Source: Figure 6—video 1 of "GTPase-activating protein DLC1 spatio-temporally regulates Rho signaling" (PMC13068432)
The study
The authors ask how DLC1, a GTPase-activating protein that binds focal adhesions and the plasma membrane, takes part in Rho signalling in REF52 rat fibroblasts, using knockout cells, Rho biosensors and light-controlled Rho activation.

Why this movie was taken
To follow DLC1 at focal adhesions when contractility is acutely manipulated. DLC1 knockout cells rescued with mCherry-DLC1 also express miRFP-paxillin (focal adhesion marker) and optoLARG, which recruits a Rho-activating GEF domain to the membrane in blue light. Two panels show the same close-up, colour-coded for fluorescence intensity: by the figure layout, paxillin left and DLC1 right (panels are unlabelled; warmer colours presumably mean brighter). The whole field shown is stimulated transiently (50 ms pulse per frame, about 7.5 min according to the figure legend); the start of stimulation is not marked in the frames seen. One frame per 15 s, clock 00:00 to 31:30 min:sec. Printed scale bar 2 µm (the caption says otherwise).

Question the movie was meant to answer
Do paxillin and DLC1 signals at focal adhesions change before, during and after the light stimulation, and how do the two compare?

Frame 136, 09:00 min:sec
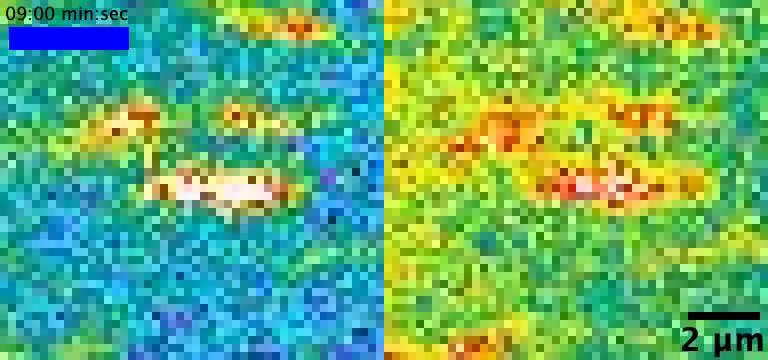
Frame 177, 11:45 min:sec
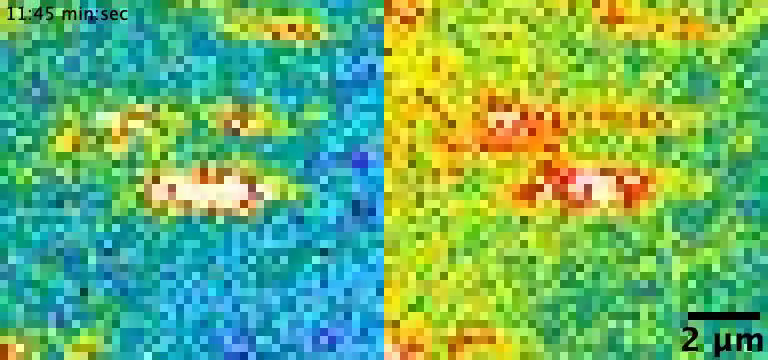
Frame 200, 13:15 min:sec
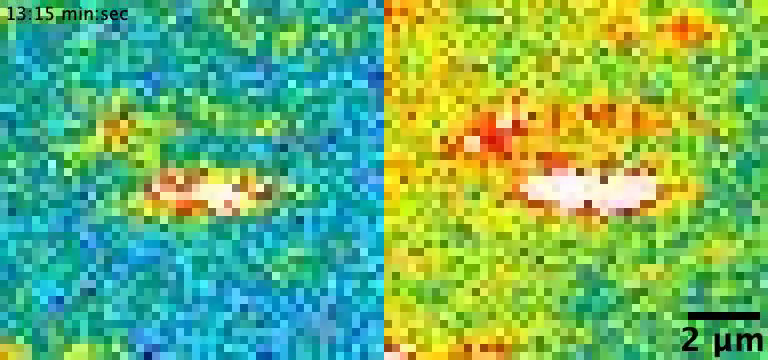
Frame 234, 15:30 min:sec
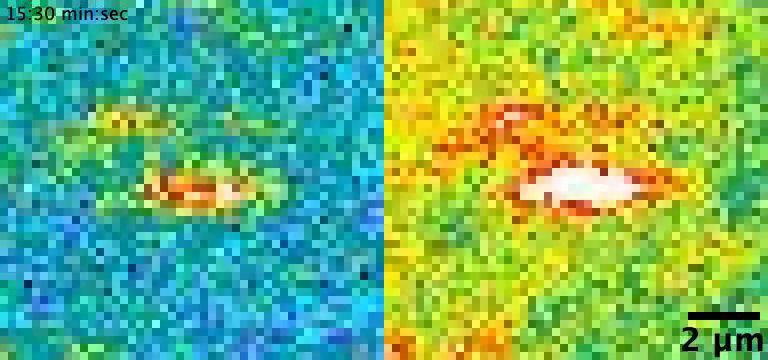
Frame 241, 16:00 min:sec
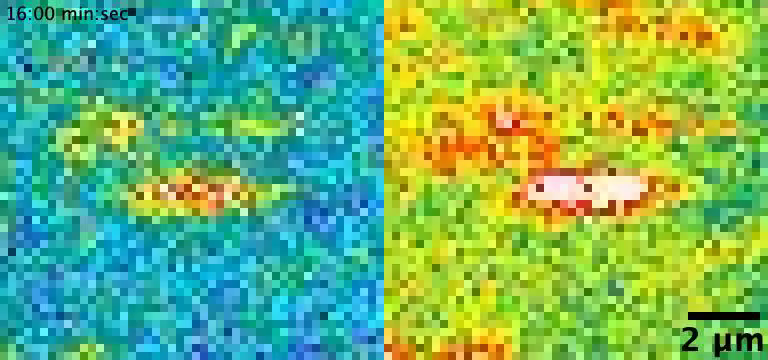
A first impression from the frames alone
DLC1 surges at light-off while the paxillin core is still largely intact, so DLC1 gain leads paxillin loss. Seen: at 11:45 (frame 177) paxillin fills the adhesion and DLC1 is only moderately enriched. By 12:30 (frame 190) DLC1 is already dense in the middle while much of the paxillin core remains. At 13:15 (frame 200) DLC1 is near the top of the display range, including over the part where paxillin is still dense. Only by about 14:15 is paxillin clearly down throughout. Inference: if this order holds, DLC1 is not simply filling sites that paxillin vacated. A faster switch, such as refolding of a force-sensitive scaffold or a signalling change when the GEF leaves, could recruit DLC1 first and paxillin loss could follow. DLC1 could even help cause that loss by lowering Rho locally. Established: earlier work cited in the notes reports DLC1 and paxillin binding the same talin R8 surface, so simple competition predicts paxillin loss before or together with DLC1 gain. Both signals approach the top of the display range, so raw data are essential.

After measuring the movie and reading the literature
DLC1 rises around light-off; a lead is unproven
In one large cell-matrix adhesion, the Rho brake DLC1 builds up around light-off while the marker paxillin is still mostly present, but DLC1 had already been returning for several minutes under the light, only 1 of 4 adhesions shows a sustained further rise, and the data cannot show that DLC1 moves first.

The decisive tests cannot be run here: raw unsaturated traces at finer time steps in many cells, and DLC1 mutants. What follows rests on one movie, one cell and four adhesions.

Light-induced Rho activity pulls on focal adhesions. Paxillin accumulates, while DLC1 first leaves and later returns. The first reader saw DLC1 dense over a largely intact paxillin core after light-off, and inferred that DLC1 gain leads, and may cause, paxillin loss.

The picture is real in the long central adhesion. After colour decoding, DLC1 rose from 0.285 to 0.313 in the first minute after light-off while paxillin slipped from 0.446 to 0.426; DLC1 reached its half-rise at 12.5 min, paxillin its half-loss at 13.5 min.

The lead is not supported. DLC1 had already regained 0.082 under the light, against 0.068 afterwards. Paxillin breaks at 11.5 min (11.25-12.0), the extra DLC1 rise at 12.0 (9.25-12.5), and the bootstrapped lag includes zero throughout. Both channels clip, which in simulation delays the apparent paxillin loss by 0.25-0.75 min.

Only 1 of 4 adhesions has a sustained DLC1 rise after light-off. The upper left has a brief one (+0.032), which goes partly against my reading. In the upper right, DLC1 falls together with paxillin and then partly returns. The top right shows no clear change. Two of these lose paxillin in the first minute without DLC1 gain, so a DLC1 surge is not needed for paxillin loss there, and paxillin loss does not by itself bring in DLC1. Background DLC1 also rises by 0.04 after light-off.

The source paper reports DLC1 return on relaxation and plots it: in Figure 7D DLC1 reaches its plateau near 13:30 while paxillin keeps falling. The order of completion is therefore in print, though undiscussed. The authors suggest talin R7-R8 refolding; earlier work showed a shared R8 surface and altered mobility of both proteins when R8 cannot unfold. Slow paxillin loss after contractility is blocked is known.

My reading: an already advanced DLC1 recovery overlaps a slower paxillin loss. That is seen; refolding is inferred, and causation by DLC1 is untested.

What is left is DLC1 returning under continuing light in 3 of 4 adhesions, visible but unremarked in the published kymographs. The fourth adhesion, the flat mean in Figure 7D until about 10 min, and the use of display colours from one cell all count against it. The other optogenetic movie has no DLC1.

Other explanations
1. DLC1 truly leads and drives paxillin loss: about 10%. For: earlier DLC1 half-time in the main adhesion; capped analysis leans that way (0.79); brief first-minute DLC1 rise in the upper left one. Against: lag includes zero; 2 of 4 lose paxillin in the first minute without a DLC1 rise. optoLARG leaves with a half-life of 10.8 s, so Rho input falls without DLC1. Causality is untested.

2. Apparent lead wholly from clipping: about 15% as the full account, likely a contributor. For: both channels clip; simulation delays paxillin. Against: Fig 7D, a plotted measurement, also has DLC1 at plateau while paxillin is falling.

3. DLC1 fills sites vacated by paxillin on talin R8: about 10% as the main driver. For: shared surface (PMC4938799). Against: DLC1 recovers under light while paxillin is still rising (main +0.051, upper right +0.089) and paxillin loss is not matched by DLC1 gain in two neighbours. The order alone cannot exclude competition, as R8 is only part of paxillin binding.

4. Focus, thickness or cytoplasmic DLC1: minor for the main adhesion but not negligible. Background DLC1 rises by 0.04 after light-off; the adhesion rise of +0.068 is on top of that.

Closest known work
Nearest: PMC13068432 (source; passages and figures opened). Same adhesion; DLC1 loss on stimulation and return on relaxation reported and plotted. What is left: the return beginning under continuing light in 3 of 4 adhesions, which its text does not mention though Fig 7B shows it.

PMC6054372 (passages opened): R8 clamped against unfolding makes DLC1 and paxillin less mobile; same scaffold, FRAP rather than light-off timing.
PMC4938799 (passages opened): DLC1 and paxillin LD motifs bind the same R8 surface; no kinetics in relaxing adhesions.
PMC12412656 (passages opened): stiffness-dependent binding of DLC1, RIAM and paxillin to talin R8; not acute.
PMC3767655 (passages opened): staggered loss of eight adhesion proteins on ROCK inhibition; DLC1 not among them.
PMC5477492 (passages opened): optogenetic RhoA with zyxin and paxillin; no DLC1 found in the passages read.

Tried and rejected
A 3 x 15 box wobbled off the adhesion (false dip near 25 min) and hid the DLC1 rise; replaced by 5 x 21. A top-right paxillin break at 8.75 min goes with slow movement at the crop edge and was not used, but it means its paxillin decline may start before light-off. The upper-left and upper-right DLC1 breaks (10.25 and 9.75 min) come before their paxillin breaks, but they mark the end of a rise, not its start, so they do not show a lead. Capping at 0.8 gave an earlier DLC1 break (10.75) but flattens DLC1, so it is not taken as a lead. My first draft said no neighbour has a DLC1 step; a check shows a brief one in the upper left, so this was narrowed. The adhesion-free control for the two upper adhesions was run but its output was cut off, so it is not used. Figure 5—video 1 was viewed as frames only.

